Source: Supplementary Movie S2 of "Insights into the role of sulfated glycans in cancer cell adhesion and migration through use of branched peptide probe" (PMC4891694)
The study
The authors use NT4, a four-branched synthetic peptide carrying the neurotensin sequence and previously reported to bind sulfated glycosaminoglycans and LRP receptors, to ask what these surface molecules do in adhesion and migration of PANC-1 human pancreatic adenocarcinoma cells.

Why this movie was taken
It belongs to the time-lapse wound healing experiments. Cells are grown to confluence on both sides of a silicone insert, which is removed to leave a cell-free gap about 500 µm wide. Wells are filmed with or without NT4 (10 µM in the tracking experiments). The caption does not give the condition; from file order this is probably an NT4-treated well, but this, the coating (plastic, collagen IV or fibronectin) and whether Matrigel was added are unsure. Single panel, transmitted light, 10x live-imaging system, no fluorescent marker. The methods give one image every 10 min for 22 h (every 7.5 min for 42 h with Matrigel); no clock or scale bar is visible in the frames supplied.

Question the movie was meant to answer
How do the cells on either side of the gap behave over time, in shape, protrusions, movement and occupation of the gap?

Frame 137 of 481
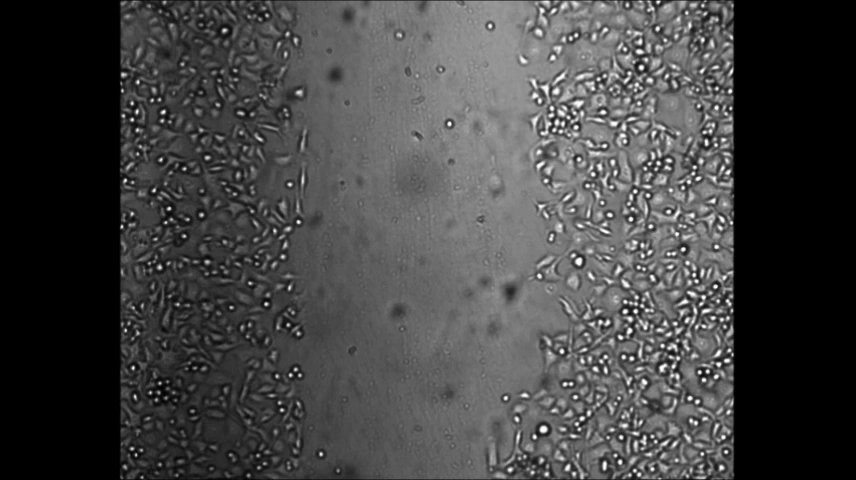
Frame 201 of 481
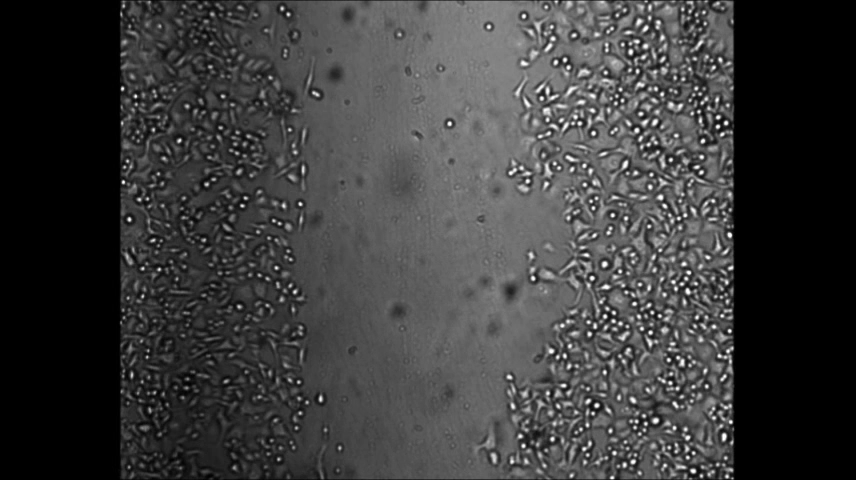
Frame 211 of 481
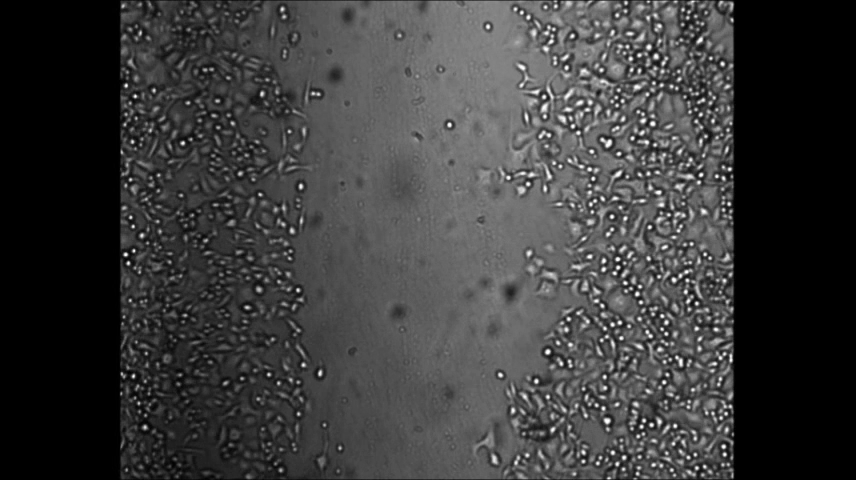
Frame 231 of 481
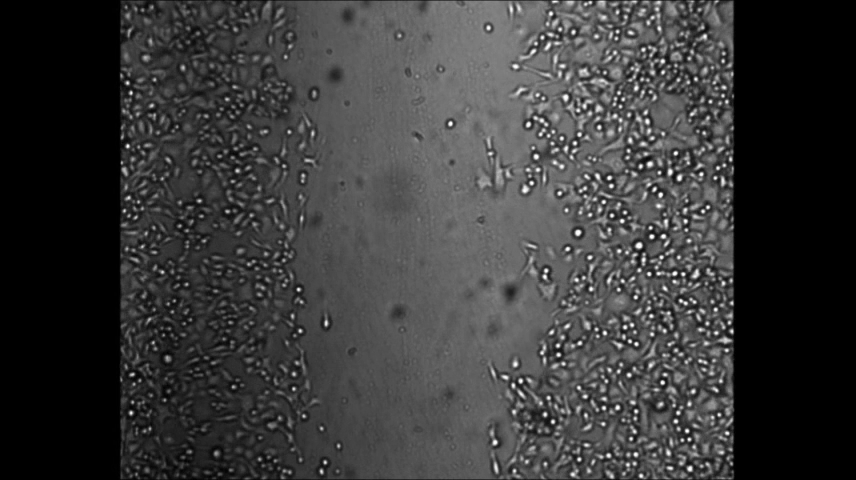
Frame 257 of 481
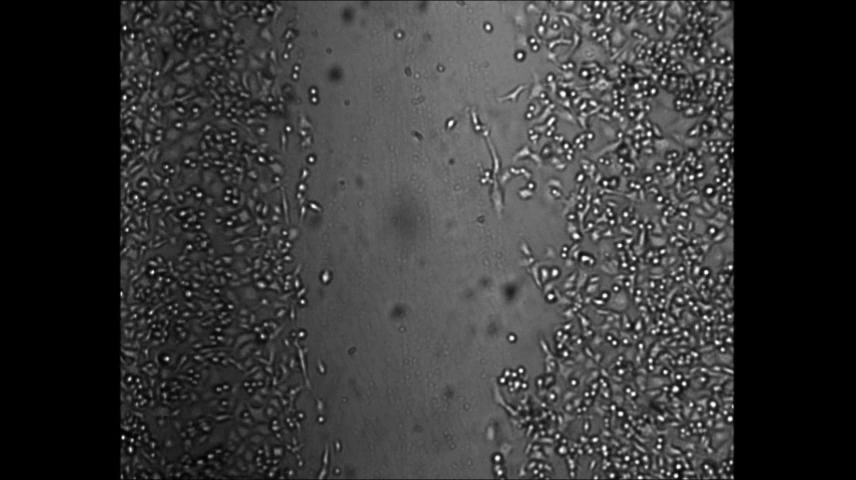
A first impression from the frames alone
Leading cells stop along a nearly straight common line, as if at an invisible boundary. Seen: by about frames 137-231 the lowest forward cells of the better-lit side have reached a position that the margin there barely passes up to frame 475. Later, cells above the bay (strand, frames 244-283), at the bay's mouth (long spindle, 283-353) and near the top (slender cells, 326-420) come to lie near the same slightly tilted line, although they arrive at different times and from parts of the front with different histories. The opposite margin also ends as a straight row. Established: cells follow or stop at adhesive borders, scratches and ridges. Inference: slow closure may partly reflect a strip of substrate that cells enter poorly, such as insert residue, a coating edge or a depleted matrix band, rather than a uniform loss of motility. This is more specific than alignment because it predicts a fixed stopping position. It also competes with NT4 as the explanation.

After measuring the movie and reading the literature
Migrating cells stall near a floor change
In one peptide-treated well, the cells on one side of a gap advance and then almost stop just past a visible change in the dish floor, while cells in one untreated well slow near a similar change but cross it; whether the floor causes the stop is untested.

First, what failed or is missing. A line fitted to the lower right rows did not predict where the top rows ended (485 versus 449-464). The left margin did not converge. No floor stain, replicate well, non-contact gap or placebo edge was available or run, so cause is untested.

The supplement identifies this as the 10 uM NT4 well and Movie S1 as control. Only 46 distinct images underlie the 481 frames, and floor debris shifts by at most about 4 px.

What is seen is a sharp slowing on the better-lit right margin. Of 30 rows, 25 were usable and 21 could be timed; 21 of 21 advanced less in the eight stills after reaching the stopping zone than in the eight before, although selecting on arrival exaggerates this. 19 of 25 ended 15-45 px past the reference, with no relation to arrival time. Row scatter fell to 12-13 px. The mean front slowed from about 2 to 0.75 px per still rather than halting, and a few cells stand beyond the line.

The zone has a visible correlate. Before cells arrive, the right flank is smooth and the gap floor carries fine texture; the change appears in three of three height blocks at constant brightness. Relative to it, cells advance 2-3 px per still on the smooth side and about zero past it. Rows still behind it keep moving late in the film, but the fastest values come from three rows.

Three measurements pull the other way. The treated left has no texture step, yet its speed also falls with depth, as regression to the mean would give. The texture edge and stop line differ in tilt, with offsets of about 5-35 px. I chose the edge after seeing the data.

The control S1 also has a texture edge on its right. Its front slows from 10-16 to 3-6 px per still there and crosses, but S1's left front slows later with no such edge, so approaching fronts may explain both.

My inference, at even odds, is that poorly entered floor, perhaps the real insert footprint, contributes to the right-hand stop. That NT4 makes this floor harder to cross is possible but rests on one well per condition.

In the passages and Figs 5-7 that I saw, the paper reports void area and pooled tracks, not position-dependent stopping. Barrier remnants are a recognised hazard (PMC5739469). What remains new is one worked case and a test: stain gap floors, use non-contact gaps, and plot speed against distance from the footprint.

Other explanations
(a) NT4 loss of directed migration alone, as the paper says: explains S1 closing and S2 not closing; does not by itself predict a position-linked stop with rows behind it still moving, but those late fast rows are few. 0.3. (b) Contact guidance by floor striae parallel to the gap: for, stopped cells lie parallel to them; against, S1 has striae and cells cross. May be the mechanism of the best reading; 0.3 as contributor. (c) Ragged front smoothing plus regression to the mean: accounts for the fall in scatter and part of the conditional speed step; accounts less well for the sharp cover step and the slowing of the mean after still 38. 0.25. (d) Drift, focus or repeated frames: excluded as a cause, debris within about 4 px; 0.02. (e) Exhaustion, toxicity or crowding: against, rows behind the edge still move at 2.4 px/still or more in stills 24-46; 0.08. (f) In S1, slowing from the opposite front and scattered cells: not excluded, and favoured by late slowing of S1's left front.

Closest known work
Nearest that I opened: PMC5739469 (passages): says barrier remnants could interfere with migration, saw rubber left by one silicone type, found fibronectin intact under another. Same concern; it does not, in the passages read, show a front slowing at such a border. Left as new here: one worked case of a front slowing close to a visible floor change, with cause unproved. Others: PMC4891694 (source, passages and Figs 5-7 opened): same wells, no position dependence. PMC11750806 (passages): same group, peptide and insert type, NT4 reduces PANC-1 closure and track distances; no boundary. PMC9954450 (passages): scratching removes matrix; different wound. PMC4606904 (passages): gelatin changes gap entry; no in-gap border. PMC9138674 (passages): keratinocytes on different coatings; no in-gap border. PMC3504005 (abstract only): film ridges cut sheet migration perpendicular to the edge about 3-fold; engineered ridges, no NT4.

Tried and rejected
First front detector was contaminated by debris and replaced. Registration of S1 failed once its gap filled, so S1 was used unregistered. Line from the lower rows failed to predict the upper rows. Speed versus distance to the late line is partly circular, so it was repeated against the floor edge, which was itself chosen after seeing the data. Mean penetration in a check is circular. No texture step on the treated left. Left speed falls with depth without a texture edge. S1 speeds beyond about -30 px turn negative because the gap-finder switches among scattered cells; not interpreted. No placebo edge scan was run.

